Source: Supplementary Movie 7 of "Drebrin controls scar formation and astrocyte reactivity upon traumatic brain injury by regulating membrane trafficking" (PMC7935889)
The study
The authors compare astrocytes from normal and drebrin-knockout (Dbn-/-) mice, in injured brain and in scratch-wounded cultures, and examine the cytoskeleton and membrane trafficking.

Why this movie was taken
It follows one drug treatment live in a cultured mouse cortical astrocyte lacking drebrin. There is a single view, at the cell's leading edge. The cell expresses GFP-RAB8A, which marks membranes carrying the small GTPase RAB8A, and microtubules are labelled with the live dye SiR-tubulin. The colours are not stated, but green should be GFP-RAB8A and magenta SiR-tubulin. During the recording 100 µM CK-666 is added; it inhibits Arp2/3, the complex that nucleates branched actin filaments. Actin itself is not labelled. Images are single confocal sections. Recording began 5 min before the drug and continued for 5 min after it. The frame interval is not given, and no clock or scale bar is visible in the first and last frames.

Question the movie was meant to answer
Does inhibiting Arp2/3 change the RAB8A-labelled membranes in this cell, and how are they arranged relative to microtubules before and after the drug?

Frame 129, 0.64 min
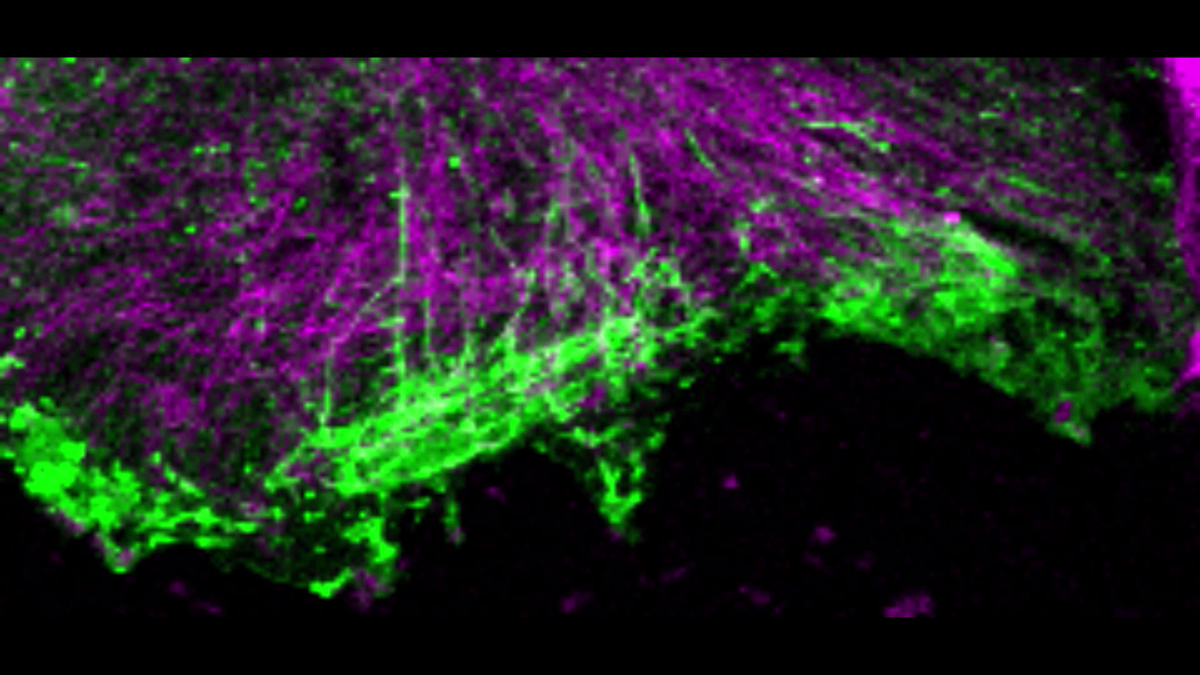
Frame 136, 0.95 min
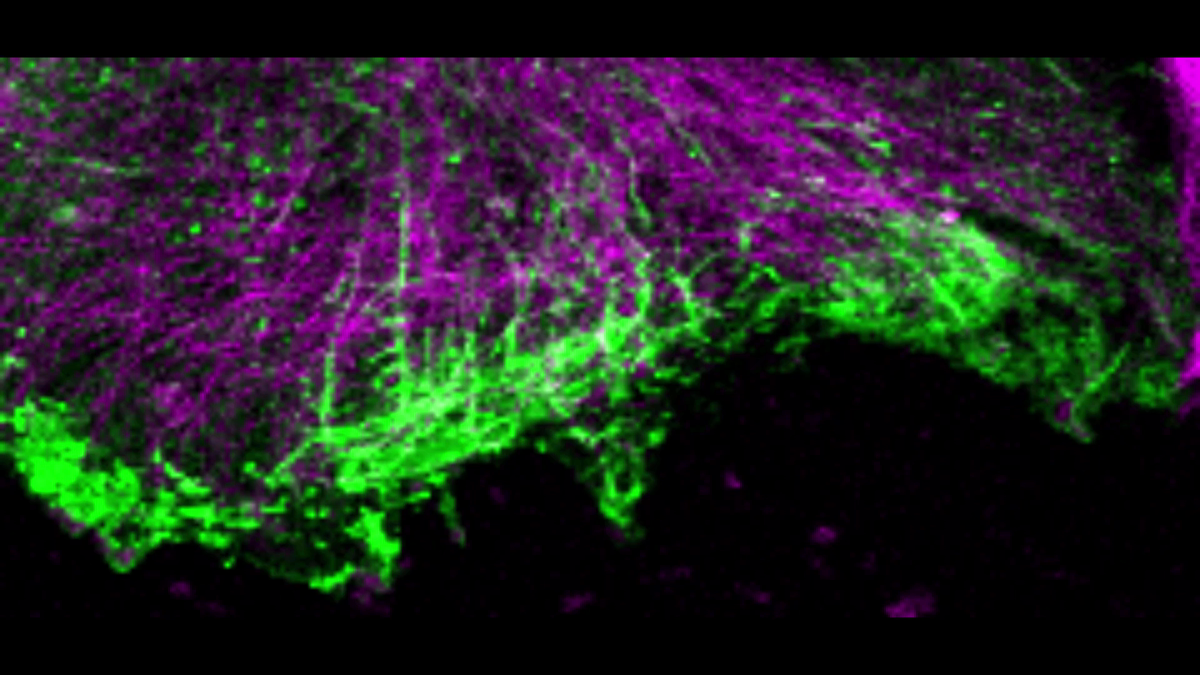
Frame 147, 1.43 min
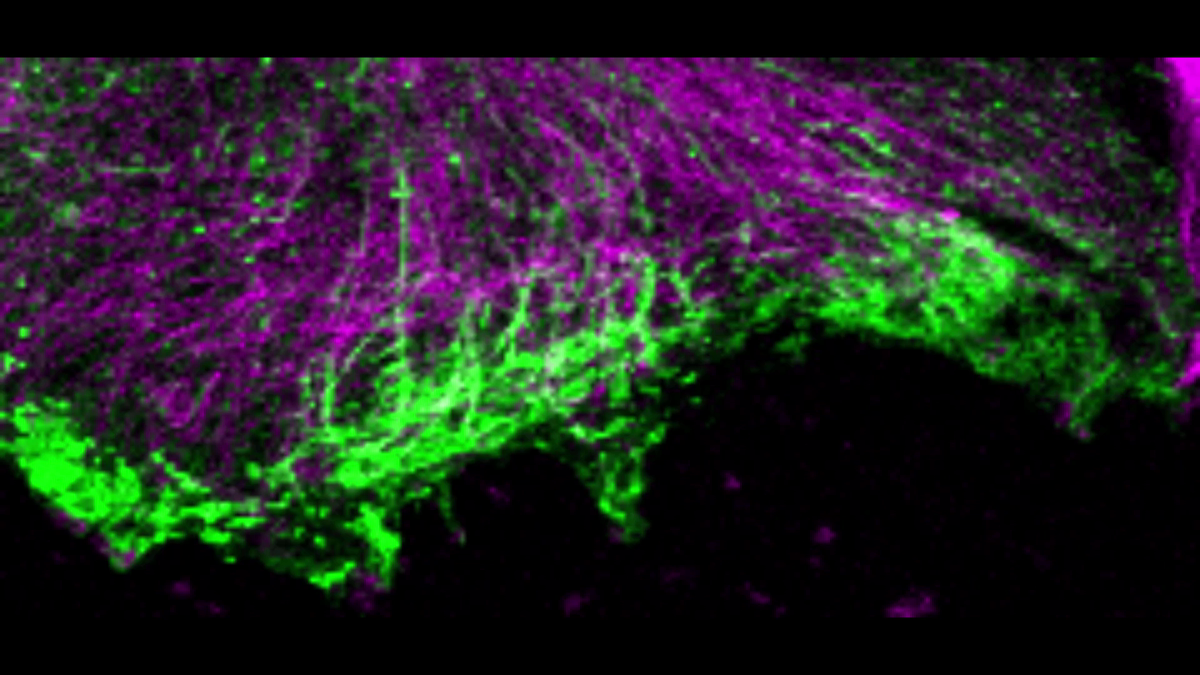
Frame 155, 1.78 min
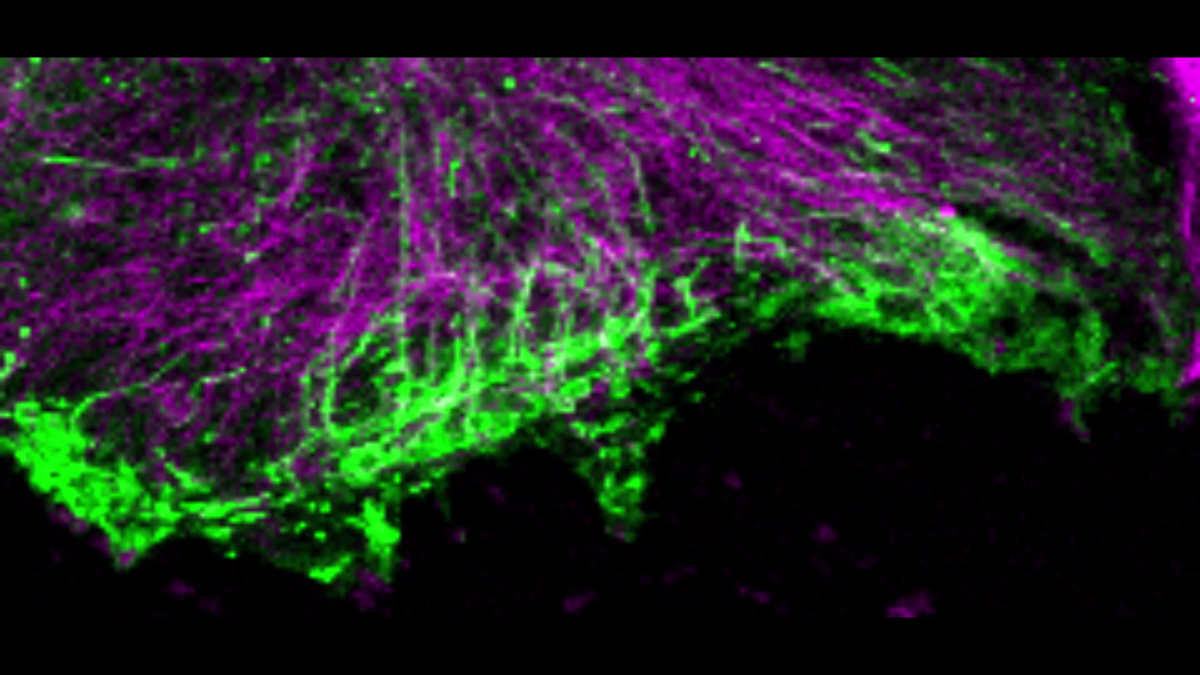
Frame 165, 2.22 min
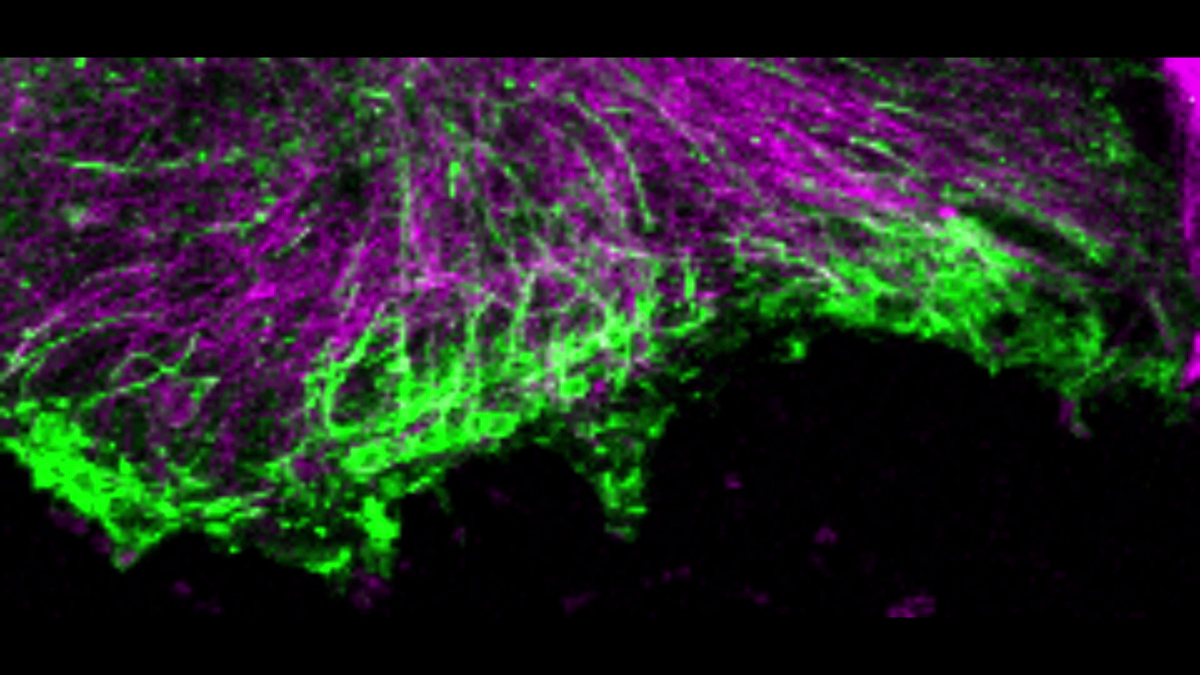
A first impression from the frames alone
Tubules reach inward from marginal bases, which predicts minus-end-directed pulling. Frames: at all three sites tubules keep a base at the margin and appear to gain reach toward the cell interior along the local microtubule direction. Established: in migrating astrocytes most microtubule plus ends face the leading edge. Inference: inward growth from a marginal base would therefore need dynein or another minus-end motor, not the outward kinesin transport usually expected for exocytic RAB8A carriers. Branched actin may normally hold RAB8A membranes at the edge against this pull. Tip growth itself is undersampled, and tubules could instead be drawn out as their bases move with the retracting edge or gather toward it.

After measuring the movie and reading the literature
Membrane tubes extend inward from the cell edge
In one astrocyte given an actin-branching inhibitor, new lengths of RAB8A membrane tube that could be assigned a direction mostly grew inward (16 of 21), which the authors already report; the proposed inward-pulling motor was not tested.

The motor claim cannot be tested here. It needs microtubule polarity, motor inhibition, faster imaging and a vehicle control, and the movie has none. The nearest test I could run, whether new tubules lie on microtubules seen one image earlier, was weak: 57% of 44 segments beat control, against 80% in the same image, where video compression may help.

What is seen: in this one drebrin-lacking astrocyte, RAB8A membranes packed at the edge become tubules after CK-666. Each half of the movie has about 14 distinct images, roughly 22 s apart. The field and green contrast jump at the title card, and tubules already stand on the main mass in the first drug image, so their birth was missed.

I skeletonised the tubules and asked which end gained length. Of 44 new segments, 16 grew inward, 5 outward, 17 were isolated and 6 touched at both ends. Synthetic inward and outward growth were never confused. The bias is 29:5 with shorter segments but only 9:3, not significant, with longer ones. It comes from the left clump (10:3) and main mass (5:1); the right cluster shows none (1:1). Losses occur too: 5 at inner tips, 3 at outer ends. On the left, tubule length 100-260 px from the margin rose from 0 to 1101 px, then fell to 596. Several left tubules first appeared detached from the margin, so 'all sites keep a marginal base' fails.

Edge retraction does not explain the reach, because the edge moves toward the tips. Entry into the optical section and reduced fission remain possible. Movie 4 repeats tubule formation in its one CK-666 cell without resolving direction; wild-type tubules in Movie 6 run inward by eye.

The paper reports this result. Its text says tubules 'extended along the microtubules towards the cell body'; the discussion proposes inward RAB8 trafficking blocked by ARP2/3 networks; Figures 4E and 7 draw an unnamed motor. Only the motor's direction is added, and it depends on a polarity I could not confirm.

The guess is also expected. Rab10/Rab8a tubules in macrophages run inward on microtubules after Rac1 is switched off, and dynein is reviewed as elongating endosomal tubes. But LRRK2 lysosomal tubules elongate toward plus ends, so direction cannot be assumed. I rate a minus-end motor at 0.5 and the item as already reported.

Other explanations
These can coexist, so the probabilities do not sum to one.
1. Arp2/3 loss mainly blocks fission, so tubules persist and lengthen under motors of both directions (0.35). For: the paper invokes WASH/ARP2/3 fission; outward and isolated gains exist. Against: fission block alone gives no inward bias. Not tested.
2. Tubules drawn out by the retracting edge (0.05). Against: the edge moves inward, toward the tips, which shortens a tubule; whole-tubule drift should also give matching outer-end losses, and only 3 were found. Sideways gathering of bases remains possible for a few.
3. Existing tubules entering the optical section (0.35 for the isolated segments, 0.1 for the whole pattern). For: single sections, break and contrast jump at the drug, detached first appearances. Against: attached progressive growth at the left clump, stable registration after the drug, tubules after CK-666 in Movie 4.
4. Kinesin on minus-end-out or mixed-polarity microtubules (0.2). Not tested. Related tubules can use KIF13, and LRRK2 lysosomal tubules elongate toward plus ends and are retracted through dynein/dynactin.
5. Attachment to growing microtubule tips (under 0.1). Weak earlier magenta would fit, but the direction would be outward if plus ends face out. Not tested.
6. Medium addition or stage handling rather than CK-666 (0.1). No vehicle control in this movie; against, SMIFH2 did not raise tubules in Fig. 4B.

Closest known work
Nearest: PMC7935889 (source, opened): same movie, same inward extension, same actin restraint. Left as new: only the guess that the unnamed motor is minus-end-directed.
PMC8203412 (passages opened): after Rac1 is switched off, Rab10 tubules, with Rab8a on them, run from peripheral premacropinosomes centripetally along microtubules; nocodazole disturbs the long vectorial movement, and the authors call it retrograde. Same: peripheral Rab8a-family tubules running inward on microtubules. Differs: macrophage, Rac1 not CK-666; no dynein passage returned.
PMC8047104 (review, passages opened): WASH loss gives endosomal tubulation; dynein elongates tubes on microtubules. Differs: general endosomes.
PMC7199855 (passages opened): Rab8/10/11-dependent WDR44 tubules are induced by cytochalasin D and destabilised by nocodazole. Differs: no inward direction.
PMC11980590 (passages opened): cytochalasin D promotes Rab8 on long tubular membranes. Differs: no direction or motor in passages read.
PMC12459091 (passages opened): LRRK2 lysosomal tubules elongate toward plus ends; RILPL1-dynactin retracts them. Opposite direction.
PMC8113518 (abstract only): JRAB/MICAL-L2 and Rab8A tubulation.

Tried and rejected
Tip kymographs: not attempted, about 22 s sampling is too coarse. Growth-end classification at the right site: too few attached gains (1:1). 90th-percentile reach at the left site: uninformative, dominated by distant specks and streaks. Pre-existing tracks: weak result, 57% of 44. Longer-segment cutoff: bias kept in direction (9:3) but not significant. Direction in Movie 4: too low resolution, mostly tangential tubules. Edge-pulling rival: rejected by retraction direction. Astrocyte microtubule polarity in print: one search, no direct paper found.

